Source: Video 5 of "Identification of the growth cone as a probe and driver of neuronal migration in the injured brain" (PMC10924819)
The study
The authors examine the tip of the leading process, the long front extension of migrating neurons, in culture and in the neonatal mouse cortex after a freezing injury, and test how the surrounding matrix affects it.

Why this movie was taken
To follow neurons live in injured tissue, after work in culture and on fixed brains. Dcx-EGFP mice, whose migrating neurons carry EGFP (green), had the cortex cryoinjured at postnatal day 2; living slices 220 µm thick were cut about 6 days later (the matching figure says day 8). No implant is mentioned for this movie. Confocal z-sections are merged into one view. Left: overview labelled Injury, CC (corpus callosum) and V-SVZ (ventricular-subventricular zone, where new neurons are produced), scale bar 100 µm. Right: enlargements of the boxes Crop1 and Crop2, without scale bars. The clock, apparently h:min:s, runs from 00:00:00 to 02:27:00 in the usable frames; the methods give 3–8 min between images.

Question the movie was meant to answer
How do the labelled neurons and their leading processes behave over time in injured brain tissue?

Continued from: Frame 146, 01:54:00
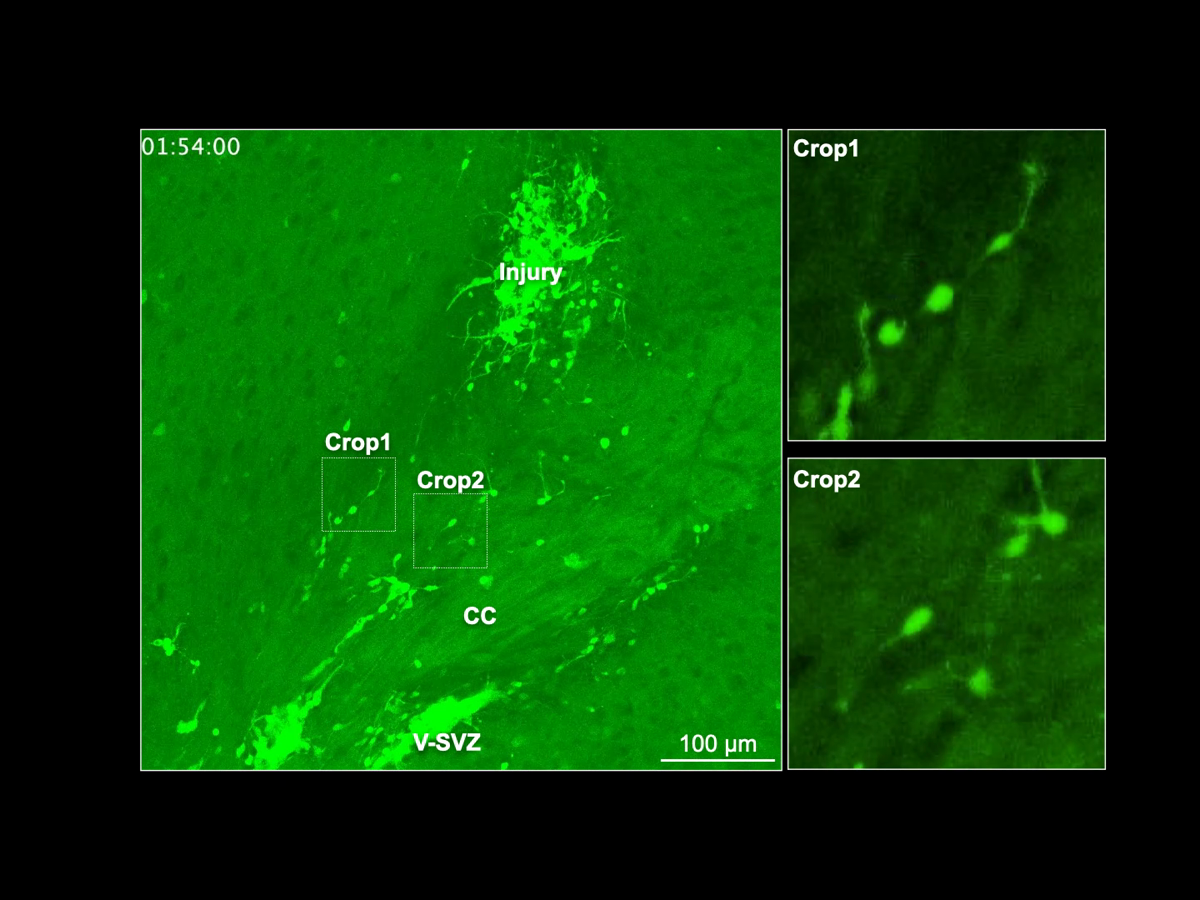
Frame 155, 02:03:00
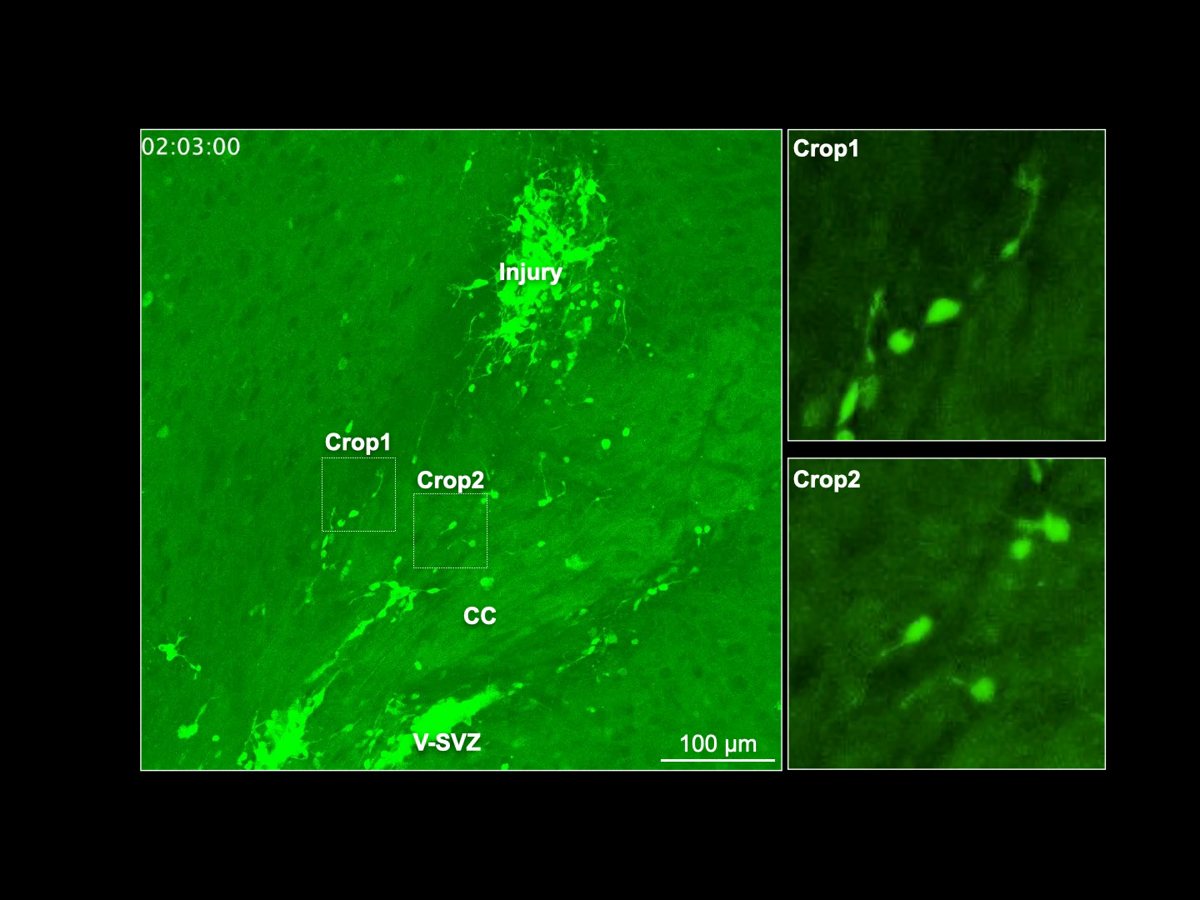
In Crop1, the lead neuron redistributes its leading-process contents while its nucleus still waits. Its swelling stretches to about 11 µm by 01:57, then by 02:03 shrinks to about 6 µm and leaves faint beads toward the soma. Such loss of volume would be odd for a separate cell body, so it favours one continuous process, although focus changes could contribute. The tip narrows, then spreads again into a broad, hooked growth-cone-like ending with no net advance beyond drift, probably as actin remodels while it samples the matrix. The soma becomes pointed toward the process, suggesting forward tension, but the gap to the swelling is now about 24 µm, so no nuclear step has occurred.

Farther back, the faint neuron's slender process advances about 6 µm.

In Crop2, the redirected neuron's process loses its visible link to the soma by 01:57, perhaps thinning or leaving focus, while its neighbour, the curved profile's rear body, creeps about 2 µm nearer and rounds up. Thickening therefore did not lead promptly to a soma step.

At the lesion flank, the neuron that left the cluster exchanges processes: its long curved one withdraws while a splayed new tip spreads close to its soma, pointing outward. In other migrating interneurons, remodelling branches in this way helps choose direction (PMC7642122).

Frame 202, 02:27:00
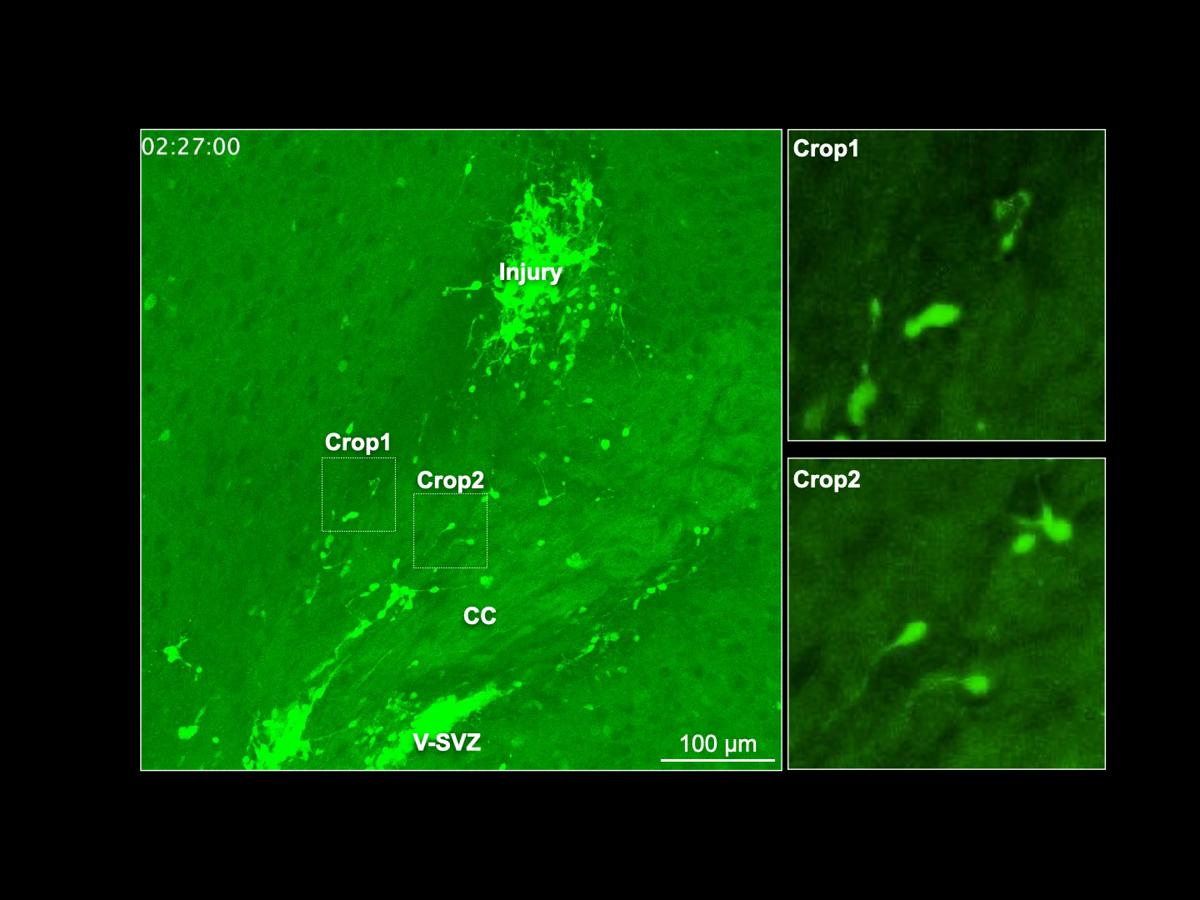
The lead neuron in Crop1 starts but does not complete a second nuclear step. Its soma pushes a short lobe toward the swelling from 02:06, then draws it back, and the soma-swelling gap is still about 24 µm at 02:27. Meanwhile its tip shortens by about 4-5 µm and folds back on itself, probably having lost adhesion or met unfavourable matrix. The follower advances and by 02:15 its body looks fused with the lead soma, most likely in contact or overlapping. Farther back, a spindle-shaped cell slides several micrometres forward over its faint neighbour, whose slender process thins to a thread ending in a bulb.

In Crop2, the early stepping neuron's sideways process becomes continuous, about 25 µm long and curving away from the lesion, and its base thickens by 02:24. The oval cell's soma shifts about 2 µm toward its own process, also away from the lesion. Both may be reversing polarity, though neither has made a full step. The redirected neuron's process is joined to its soma again by 02:15.

The neuron outside the lesion flank keeps its new, straight outward process with a spread tip. At the chain's end, the neuron that left the group extends a thin process to about 40 µm without a further large soma step. Exploration outpaces translocation.

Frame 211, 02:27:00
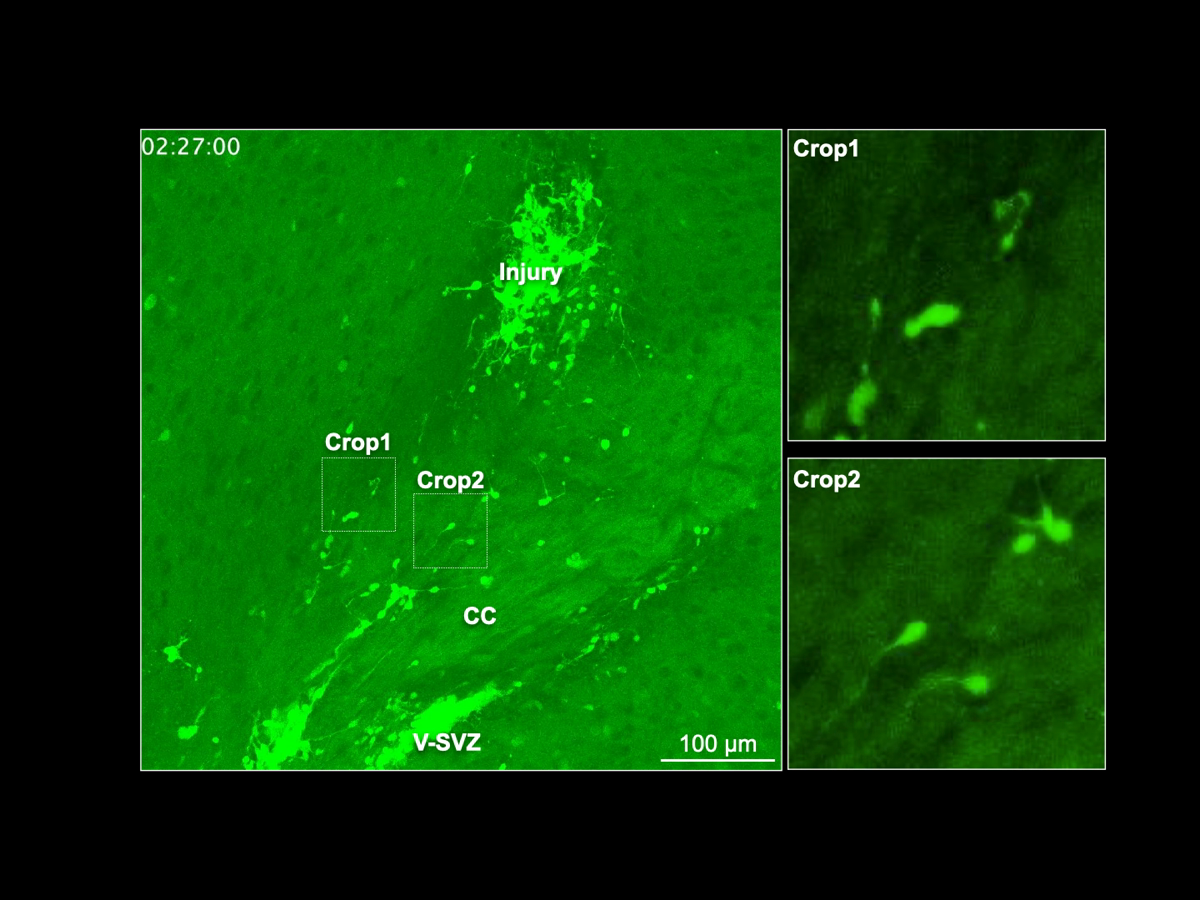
No biological time has passed: the clock stays at 02:27:00 and every soma, process and tip is unchanged, so this is the last time point held on screen. The lead neuron's hooked tip and unmoved soma therefore cannot be read as a longer stall.

This end state still sums up the recording. Neurons between the V-SVZ and the lesion remained motile about six days after injury, but soma steps were few and asynchronous, while leading processes extended, reshaped, withdrew or changed direction more often, and not always toward the lesion. In the lead neuron of Crop1, the soma lagged while its tip was still advancing and did not catch up after the tip stopped and folded back. This fits a tip that must hold its grip before the nucleus can follow, but also a delay in the nuclear machinery itself. Whether scar matrix such as chondroitin sulphate proteoglycans caused this is a guess, because matrix is not labelled here and there is no uninjured comparison.

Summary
Doublecortin-expressing newborn neurons normally migrate in steps: a leading process extends and takes hold, then microtubules, their motors and actomyosin bring the soma forward. About six days after cryoinjury, labelled neurons form chains in the corpus callosum and scatter toward the crowded lesion.

In Crop2, one spindle-shaped neuron extended its process and advanced about 13 µm by 00:15, then slowed. In Crop1, the lead neuron's growth-cone-like tip advanced about 50 µm between 00:00 and 01:36, while its soma made one jump of about 15 µm by 01:18. A new swelling then moved until it lay about 22-24 µm ahead, but the soma did not follow; the tip stopped advancing at about 01:54 and by 02:27 had shortened and folded back.

Direction was not uniform. Two Crop2 neurons, including the early stepping one, grew processes away from the lesion. At the lesion's flank, a neuron sent a long process outward, moved its soma out of the cluster by 01:30, then replaced that process with a new one. At the callosal chain's end, another soma left the group. The lesion cluster showed no clear net gain of cells.

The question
Partly. Labelled neurons near the lesion remain motile, but soma steps are few and asynchronous, while processes extend, branch, withdraw and redirect more often. In Crop1, 00:00 to 01:36 shows steady tip advance, soma displacement and a new swelling; 01:36 to 02:27 shows the tip advancing, stalling and folding while the soma makes no further net advance. Crop2 shows an early step (00:00-00:42), then mainly exploration and slow creeping. This fits tip behaviour influencing migration, but only as a correlation in a few cells, and tip advance alone did not guarantee a soma step. Blocking a receptor for chondroitin sulphate proteoglycans lets more neuroblasts enter stroke lesions in other work (PMC9677607). This movie lacks an uninjured comparison, matrix or cytoskeletal labels and a manipulation, so it cannot show that injury matrix causes the tip changes or the stalling.

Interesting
1. The Crop1 swelling advances and then shrinks while the soma waits (01:36-02:27). Front and nuclear movement may have uncoupled, perhaps as grip failed. Moderate confidence in the pattern, low in the cause; a separate cell remains possible. Test with sparse membrane, nuclear and centrosome labels, plus traction or adhesion reporters.

2. Two Crop2 neurons grow processes away from the lesion: the oval cell from about 00:50, reaching about 30 µm, and the early stepping neuron from about 01:15. The oval soma shifts about 3 µm that way after 01:36. They could be reversing polarity, or keeping trailing anchors. Confident of the processes, unsure of their role. Test by longer imaging with centrosome and Golgi markers, and by cutting a process with a laser.

3. A neuron at the lesion flank extends a curved process of roughly 60 µm outward, leaves the cluster, and from about 01:54 withdraws it while a new tip spreads near its soma. Neurons reaching the injury may therefore leave or patrol its edge. Moderate confidence, because cells overlap and focus varies. Test by co-imaging vessels, radial glia and chondroitin sulphate proteoglycans, with and without chondroitinase.

